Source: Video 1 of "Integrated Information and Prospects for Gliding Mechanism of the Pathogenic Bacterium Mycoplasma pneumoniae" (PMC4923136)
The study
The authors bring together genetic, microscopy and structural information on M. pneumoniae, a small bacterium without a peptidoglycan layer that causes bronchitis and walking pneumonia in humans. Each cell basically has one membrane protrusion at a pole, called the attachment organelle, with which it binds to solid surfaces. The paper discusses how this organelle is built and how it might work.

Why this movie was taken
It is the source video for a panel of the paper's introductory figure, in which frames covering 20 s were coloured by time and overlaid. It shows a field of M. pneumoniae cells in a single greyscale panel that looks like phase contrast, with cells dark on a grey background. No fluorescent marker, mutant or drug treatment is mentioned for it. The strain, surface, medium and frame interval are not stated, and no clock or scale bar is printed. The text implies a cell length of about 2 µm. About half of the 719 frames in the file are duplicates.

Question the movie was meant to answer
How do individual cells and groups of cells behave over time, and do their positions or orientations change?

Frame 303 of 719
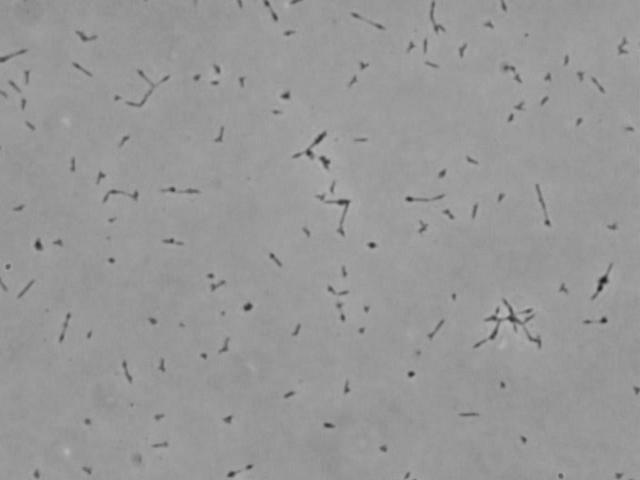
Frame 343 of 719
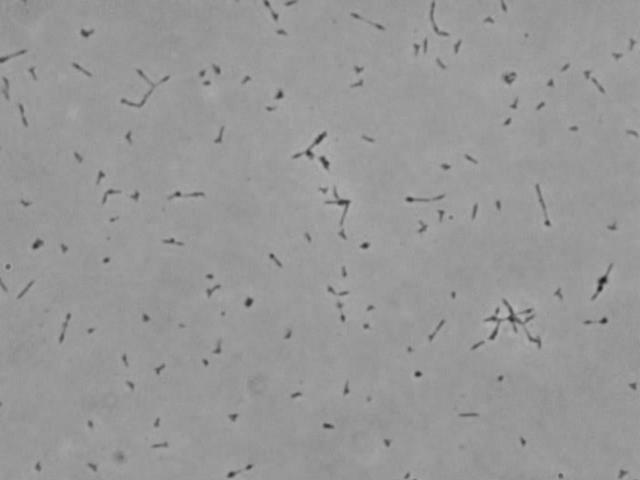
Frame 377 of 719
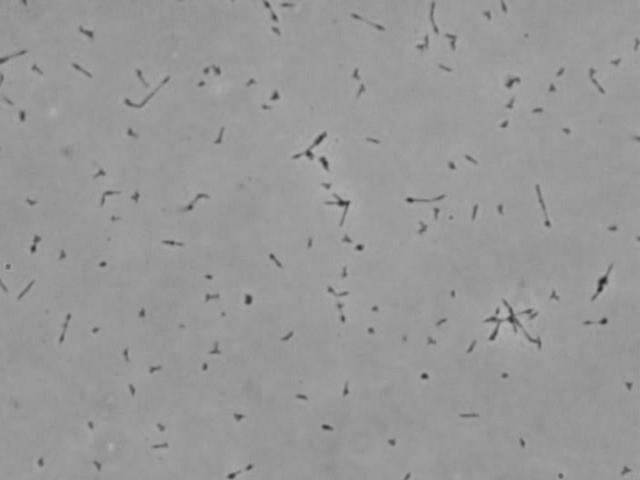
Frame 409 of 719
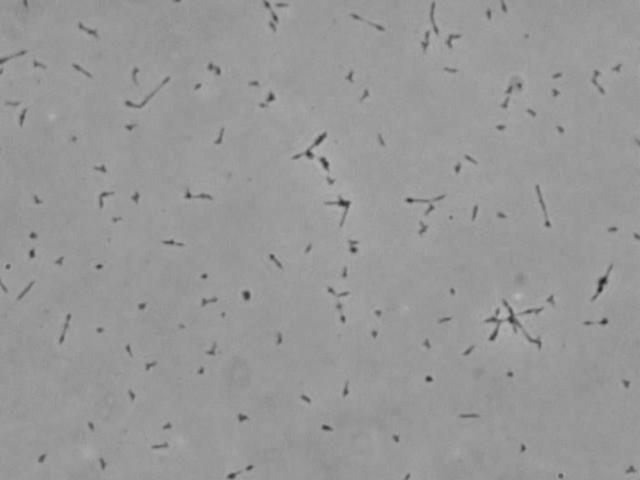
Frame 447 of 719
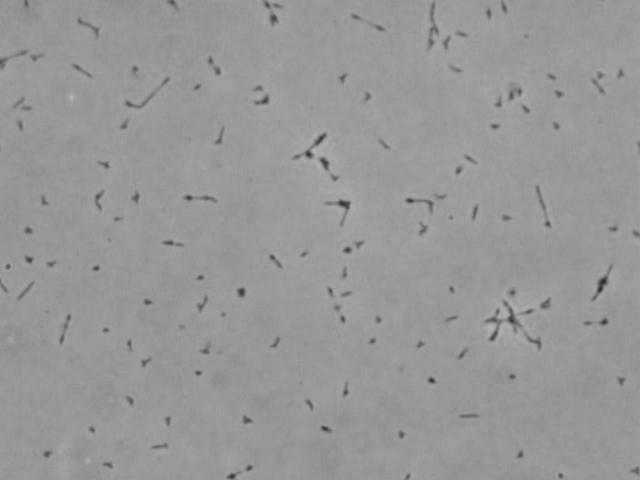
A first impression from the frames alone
A thread bent by a side arm snaps straight when the arm comes off. Frames show the upper-left arm separating and the previously deflected span becoming straight within the few frames between 370 and 377, while the elbow lower down keeps its angle to the end. This looks like release of a stored lateral load. Inference: the arm pulled sideways on a tensed span; the deflection could in principle report gliding force in a wall-less cell. The persistent elbow suggests a pinned or structurally fixed bend, distinct from the elastic one.

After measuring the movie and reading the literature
Bent thread springs straight when side cell detaches
In one thread of joined bacteria, a cell attached to its side moves away over several hundred frames while the thread bends towards it, and when the join breaks the thread springs straight within two to four frames and the freed cell moves off.

What could not be tested comes first. Force, stiffness and the true recoil time are out of reach in this movie, there is no second movie, and the event is single. A test of whether load stalled the cell came out against that claim.

Mycoplasma pneumoniae glides behind a sticky polar organelle, and cells often lie joined in branched chains. In the upper left of this movie a thread has an elbow, an upper span ending in a dark head, and a side cell joined midway along the span. The first reader saw the arm come off and the span straighten between frames 370 and 377.

The pixels confirm this. The Y is whole at 373, faint at its node at 375, and at 377 the arm is free and the span straight. The span was nearly straight at the start (0.40 px); as the side cell's head moved away its node was drawn out to 3.66 px, about 0.5 µm. In the release step its bow changed by 1.39 px, while 21 of 21 other static objects changed by 0.31 px or less; one of those did wobble by 1.06 px a step earlier. The thread then stayed straight. Its shape under load was thus elastic, and the arm held it there. Equal arm angles with both spans (102 deg) fit a balance of pulls.

That the pull came from gliding is a fair inference, since this species pulls with about 24 pN in optical tweezers. It is not shown. The cell was nearly still before release (0.61 px per 100 frames) and fast after (15.1), but it had been as slow (0.64) at frames 103-137 under less than half the final bend, it slowed again to 2.7 when free, and 22 of 137 moving tracks had such pauses. The arm was also not simply elastic: it lengthened early on with little added bend, and the freed cell stayed long. The elbow persists but opens by about 8-10 deg, because its upper limb turns. A cell docking at the far end shortly before may have been the trigger.

Of three link breaks examined in the movie, this one recoils clearly, one (333-335) does so weakly, and one (223-229) turns gradually without a snap.

Figure 1 plots the side cell's track but not the thread, and the passages searched do not mention the event. Ten searches found no report of it. Pulling against a spring is known from PMC8498583; what is left as new is one visible case of it between joined cells.

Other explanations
1. Overlap of two separate cells (2%). Against: the span itself bends at the contact and straightens when contact is lost; it was nearly straight when the arm was short.
2. Drift, focus, codec or splice artefact (2%). Deflection is relative to the thread's own ends; 21 of 21 static controls moved 0.31 px or less in the step where the thread moved 1.39. One control wobbled by 1.06 px at 373-375. The faint node at 375 may be blur or codec blending, so relaxation time is only an upper limit.
3. The thread straightened actively and threw off the arm, or its right head moved (7%). The head moved under 1 px at release; active straightening would look alike.
4. A round cell docking on the left end at about 329-373 caused it (4%). It tilted the left limb from 12 to 18 deg, but most of the bend was there before. It could have been the trigger.
5. Within the load account: the side cell was held, or pausing of itself, rather than stalled by the thread. Not excluded.

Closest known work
Nearest opened: PMC8498583 (keyword passages). M. pneumoniae pulls a bead against an optical trap until the force levels off; stall force 23.7±6.3 pN (M129), 19.7±5.3 pN (FH). Same: a gliding cell can pull against a spring with measurable force. Different: trap and bead; no cell-to-cell load, thread or recoil. Left as new: one visible case of a joined cell bending a thread of cells and the thread recoiling when the join breaks.
PMC4923136 (opened): mutant organelles detach and glide away; no loaded chain.
PMC8475190 (keyword passages): M. genitalium division genes; no such event found.
PMC4937208 (abstract only): detachment force of M. mobile from glass.
PMC4014417 (abstract only): elastic coupling of Myxococcus motors to substrate.
Motility-assisted separation of dividing mycoplasmas is recalled from memory and was not checked. Ten searches found no report of this event.

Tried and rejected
My earlier claim that load stalled the cell is withdrawn: it paused as fully at low load, and 22 of 137 moving tracks pause too. My earlier statement that two other links snap likewise is narrowed to one weak case and one negative. A first static-rod control used a wrong window (s.d. 2.9 px) and is replaced by 21 controls. An automatic search for sudden changes did not list the known snap in its top 25, so it says nothing about frequency. Ridge maxima near the arm jumped onto the arm. Force and spring stiffness cannot be measured here; they need calibrated tweezers. About 30 file frames/s is an inference from the 20 s figure panel; it gives 0.62 um/s for moving cells.

